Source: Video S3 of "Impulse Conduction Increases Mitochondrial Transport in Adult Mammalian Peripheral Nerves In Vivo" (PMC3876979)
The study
The authors expose the saphenous nerve, a sensory nerve of the leg, in living, anaesthetised adult mice, film mitochondria inside its axons by confocal microscopy, and test how electrical or chemical stimulation affects their movement, distribution and shape.

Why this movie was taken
It is the sham control for the electrical stimulation experiments. The nerve was de-sheathed and stimulating and recording electrodes were placed on either side of the imaging site; the equipment was on, but no stimuli were delivered. Red is TMRM, a dye that accumulates in mitochondria with a membrane potential; it labels mitochondria in Schwann cells as well as in axons. Single panel, with several axons running roughly left to right; the foot is to the right, so rightward is anterograde and leftward is retrograde. A node of Ranvier lies in the uppermost axon. Frames are 1.97 s apart, 50 frames, with a printed clock from 0 to 98 s. The analysed field is given as 124 µm long; no scale bar value is stated.

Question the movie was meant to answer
In axons given no stimuli, do mitochondria move, and if so how many, which ones, how far and in which direction?

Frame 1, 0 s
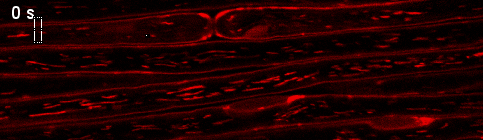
Several myelinated axons of the saphenous nerve run side by side, each wrapped by Schwann cells. Their mitochondria supply ATP, much of it for the Na⁺/K⁺ pumps that restore ion gradients after impulses. From other work, most axonal mitochondria are stationary at any moment, while a minority travel on microtubules, carried toward the foot by kinesin and toward the cell body by dynein. This sham control asks how much of that traffic occurs when no stimuli are delivered.

At 0 s the axonal mitochondria hold TMRM, so they are polarised and the exposed axons appear energetically viable. They are slender rods lying along the axon, as expected of organelles tethered to or carried on a longitudinal cytoskeleton. Density varies: the uppermost axon has few in this optical plane, while others have crowded files, some apparently end to end.

Schwann cells also take up the dye, outlining the myelin and brightening where their paranodal ends flank the constricted node. The oval swellings against two lower fibres, with bright caps, are probably Schwann cell bodies with mitochondria gathered beside the nucleus. The dashed box across the uppermost axon probably marks a window for counting passing mitochondria. One frame cannot separate moving from stationary mitochondria, so this is the starting map.

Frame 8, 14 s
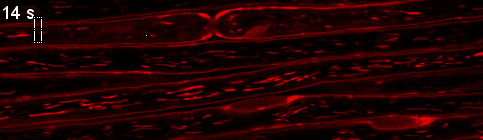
With no impulses being driven, most mitochondria stay docked while a few small ones already travel in both directions. The rods in the crowded files keep their spacing and order for 14 s, as do the bright ones near the counting window in the uppermost axon. The end-to-end pair in the axon below also holds its place, and its narrow junction shows no lasting fusion or separation. These mitochondria are probably held by anchors to microtubules or by inactive motors.

The traffic is clearest in the axon that passes beneath the first probable Schwann cell body. Three small, dim mitochondria there move toward the foot, two covering about 9 µm and one about 4 µm by 14 s, at 0.3–0.7 µm/s. A fourth runs about 9 µm toward the cell body by 12 s, near 0.8 µm/s. These speeds fit kinesin and dynein. All four appear under about 1 µm long, so they carry little of the axon's mitochondrial mass, and they pass docked neighbours that do not shift.

TMRM shows no general loss in axons or Schwann cells, so the stillness of the long rods does not suggest energetic collapse.

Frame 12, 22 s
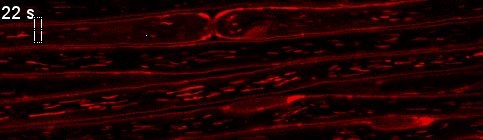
In the crowded axon, a compact mitochondrion with a thin extension toward the foot loses its TMRM signal. The extension fades first, through 16 and 18 s, then the compact part falls to background between 18 and 20 s and is still missing at 22 s. The short mitochondrion just behind it also dims, while rods a micrometre or two away keep their brightness and position. In the uppermost axon, well footward of the node, a rod of about 3–4 µm goes dark over the same seconds.

These mitochondria may have abruptly depolarised and released their TMRM; spontaneous TMRM fluctuations in single mitochondria are known in cultured neurons (PMC3587568). Slipping out of the thin optical plane is the alternative. No matching bright rod appears farther along, and a return of signal at the same spot would favour transient depolarisation.

Transport continues in the axon beneath the first Schwann cell body. The two faster footward runners each gain about another 6 µm between 14 and 22 s, and another small mitochondrion moves about 5 µm toward the cell body between 16 and 22 s. The bright files hold their order, so unstimulated axons combine a docked majority with a small, fast-moving minority.

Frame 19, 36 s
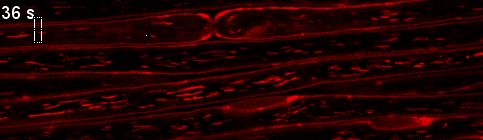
Another mitochondrion in the crowded axon, next to the probable Schwann cell body, loses its TMRM signal without travelling. This slender rod, several micrometres long including a thin extension toward the foot, still glows at 24 s, dims through 26 and 28 s, and is gone by 30–32 s. A small dot at its footward end persists, fainter, to 36 s, and the short mitochondrion just behind stays bright. Local depolarisation could explain this. If so, the dot is probably a separate mitochondrion, because a continuous inner membrane should lose potential along its whole length. A shift out of the optical plane is not excluded.

Meanwhile transport goes on around docked neighbours. In the axon beneath the first Schwann cell body, one small footward runner covers another 9 µm. In the axon just below the uppermost one, a small mitochondrion runs about 5 µm toward the foot between 24 and 32 s, near 0.6 µm/s, then almost stops. In the uppermost axon a dim one moves about 3 µm toward the cell body from 24 to 28 s and halts at the counting window. In the crowded axon a brighter mitochondrion creeps about 2 µm toward the cell body. Kinesin and dynein therefore both work without driven impulses, mostly on small cargo.

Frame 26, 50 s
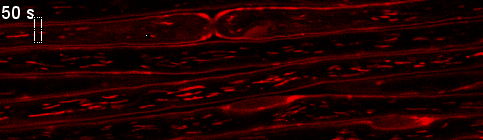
In the crowded axon, the compact mitochondrion that went dark at 20 s regains TMRM at the same spot at 44 s, then flickers. Its footward extension stays dark. Return without displacement rules out departure by motors. It fits a transient loss and rebuilding of membrane potential better than a focal shift, because adjacent rods kept their brightness throughout.

In the uppermost axon, a thin segment just on the cell-body side of the node flashes: faint at 36 s, bright at 38 s along 2–3 µm, almost gone by 40 s. The bright mitochondrion touching it does not change. This too fits a brief gain in potential in a separate mitochondrion, though a passing change of focus remains possible.

Transport runs both ways in the same axon. A small, dim mitochondrion advances about 5 µm toward the node and foot from 38 to 50 s, near 0.4 µm/s. The one that had halted at the counting window resumes by 48–50 s and leaves it toward the cell body, probably carried by dynein. In the lowest axon, a mitochondrion runs about 7 µm toward the foot. The long docked rods still keep their order.

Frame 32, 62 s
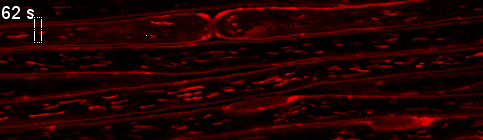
In the axon just below the uppermost one, motors carry mitochondria both ways. A small, round mitochondrion leaves the footward end of a thin rod after 50 s, covers roughly 1 µm per frame to 56 s, then slows, reaching about 4 µm by 62 s. Another small one farther toward the foot moves about 5–6 µm the same way. A third runs about 8 µm toward the cell body between 54 and 62 s, near 1 µm/s, which fits dynein. Docked rods do not shift as they pass. In the uppermost axon, the dim mitochondrion moving toward the node gains another 6 µm, and the one that left the counting window continues toward the cell body. In the lowest axon, the footward runner covers about 7 µm.

Beside the node, the slender segment seen at 38 s returns at the same place by 58 s and stays to 62 s, so it never departed.

In the crowded axon, a small mitochondrion and its thin footward extension lose TMRM between 50 and 54 s. Two other segments a few micrometres apart dim together between 58 and 60 s while the rod between them stays bright. Such selectivity favours local loss of potential over a general change of focus, and the pair may belong to one mitochondrion.

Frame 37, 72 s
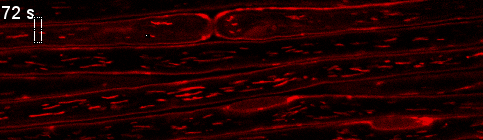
Two kinds of change continue without driven impulses: slow or brief transport, and switching of TMRM at fixed positions. In the lowest axon, the footward runner pauses for several seconds until 66 s beneath the second Schwann cell body, then moves about 3–4 µm by 72 s. Pausing within one run fits a cargo whose motors disengage or meet an obstacle. In the uppermost axon, the small mitochondrion that left the counting window creeps past the long docked rod toward the cell body, while the one heading for the node slows after nearly 2 µm. No bright mitochondrion crosses the window.

In the crowded axon, the slender rod that vanished by 32 s regains TMRM at its original place between 60 and 66 s. Its partial recovery over several seconds fits dye re-entering a repolarising mitochondrion. The slender segment beside the node stays lit through 72 s, and another site footward of the node lights up near 70–72 s.

In the axon below, a thin tail fades gradually while its compact neighbour stays bright, which could be either a change of potential or a small tilt. Most rods keep both place and brightness.

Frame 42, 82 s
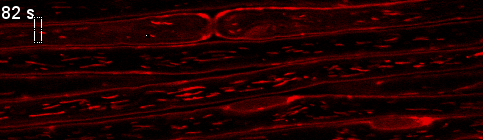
The long mitochondrion on the cell-body side of the counting window loses most of its TMRM signal without leaving its place. This rod, about 5 µm long, is bright at 76 s, dims at 78 s, and by 80 s is a faint trace along the same line, still there at 82 s. Its two halves fade in step, and the trace is no wider than the bright rod had been. That pattern favours loss of potential across one continuous inner membrane over a rod tilting or blurring out of the optical plane, though TMRM alone cannot prove it. The mitochondria just footward keep their positions and most of their brightness, so neither the axon nor the field has failed.

In the same axon, the small mitochondrion moving toward the cell body passes beyond the rod and reaches the edge of the field by about 76 s, while the one heading for the node has paused. In the lowest axon, the footward runner covers about 5–6 µm in 10 s, near 0.6 µm/s. In the axon below the uppermost one, a slender rod begins to creep toward the foot by 1–2 µm, sliding over a small docked dot. Transport and changes of potential thus proceed side by side.

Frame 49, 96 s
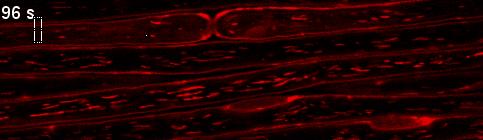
In the axon below the uppermost one, a slender rod about 3 µm long, already creeping toward the foot, speeds up. Its trailing end advances about 2.5 µm from 84 to 94 s, fastest near 90 s, and slows as it nears the next rod. This fits kinesin engaging more fully on a largely docked mitochondrion, and its stationary neighbours rule out sliding of the whole axon. The small dot left at its starting end was already at that spot before the rod reached it, so the rod has slid off a separate docked mitochondrion and fission is not needed. In the same axon, a small mitochondrion runs about 6 µm toward the cell body between 82 and 90 s, near 0.75 µm/s.

The uppermost axon shows several switches in TMRM at fixed places. The bright mitochondrion beside the node dims by more than half between 82 and 84 s while its slender partner stays lit. A pair footward of the node lights up at 84 s. At 92 s a short mitochondrion reappears where one had gone dark at 54 s, so it did not arrive by transport. The short one at the counting window fades at 94 s. The dim mitochondrion heading for the node advances about 2 µm.

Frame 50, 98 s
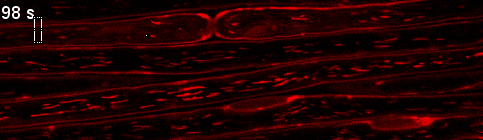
The unstimulated axons end the movie with most mitochondria in place and still holding TMRM. In the crowded axon, the thin footward tail of one compact mitochondrion, roughly 3 µm long, loses about half its signal between 96 and 98 s while the compact part brightens. The same exchange appeared near 72 and 86–88 s and reversed, so this is probably a slight tilt through the optical plane and not a lasting loss.

Over 98 s, roughly 25 to 30 runs of 2.5 µm or more can be followed, at least two thirds of them toward the foot. They occur in every axon with enough mitochondria to judge, but the longest are in the axon beneath the first Schwann cell body and in the lowest axon, at 20–30 µm. The movers are mostly small and dim. The mitochondrion travelling toward the node in the uppermost axon is still several micrometres short of it. Baseline transport therefore runs both ways without driven impulses, carried by a small minority, while the long, bright pool stays docked. Changes of TMRM at fixed positions are a separate behaviour, concentrated in the uppermost and crowded axons.

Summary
Sensory axons in the saphenous nerve rely on mitochondria for much of the ATP that powers ion pumping. Here, without driven impulses, the long, bright mitochondria in the crowded files kept their order from 0 to 98 s and most held TMRM, so most of the pool stayed docked and polarised, as did the Schwann cells.

A small, dim minority travelled in both directions past these docked neighbours, at about 0.2–1 µm/s and often with pauses. Kinesin and dynein probably drove them.

A second behaviour was abrupt gain or loss of TMRM at fixed sites, confined almost entirely to the uppermost and crowded axons. Several sites went dark and later relit in the same place: in the crowded axon at 20 s with return at 44 s and at 30 s with partial return by 66 s, and footward of the node at 54 s with return at 92 s. These are not journeys and fit transient depolarisation better than focal shifts.

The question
Yes, mitochondria move without stimulation. I could follow roughly 25 to 30 runs of 2.5 µm or more, at least two thirds toward the foot and the rest toward the cell body. The movers were mostly small, about 1 µm or less in apparent length; a slender 3 µm rod moving 5–6 µm toward the foot was an exception. Most runs covered 3–10 µm. The longest were footward: about 30 µm (0–52 s) and 23 µm (0–76 s) in the axon beneath the first Schwann cell body, and nearly 30 µm (34–98 s) in the lowest axon. Retrograde runs reached about 10 µm; one dim mitochondrion passed through the counting window toward the cell body, entering by 28 s and leaving by 50 s. No bright mitochondrion crossed it.

The movie answers for one nerve field. The bright, long mitochondria are almost all stationary. The count is a minimum, because dim or out-of-plane travellers are missed and some runs may be fragments of one journey. In motor axons of the sciatic nerve, too, more mitochondria move footward and stationary ones are longer (PMC11544082).

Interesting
1. Single mitochondria lose TMRM while close neighbours keep it, and some recover at the same spot. The long rod at 76–80 s faded in step along its length without broadening. Confidence in transient depolarisation is moderate; small tilts remain possible. Spontaneous signals in single mitochondria occur in other peripheral axons, cluster locally and grow larger after nerve crush (PMC4802380), so exposure or light could contribute. Fast z-stacks with a potential-independent matrix label would separate the two.

2. The slender rod that moved away in the axon below the uppermost one left a dot that had been there from the first frame. It slid past a separate docked mitochondrion, so this is not fission. Moving and docked mitochondria can lie closer than the microscope resolves, and tracking backward in time is needed before calling a split.

3. Long-distance traffic and abrupt changes of TMRM were prominent in different axons: the longest runs in the two lower axons, the switching in the uppermost and crowded ones. Whether this reflects fibre type, energy state or the optical plane is unknown. Volume imaging of identified fibres with a matrix label and a potential dye would test it.

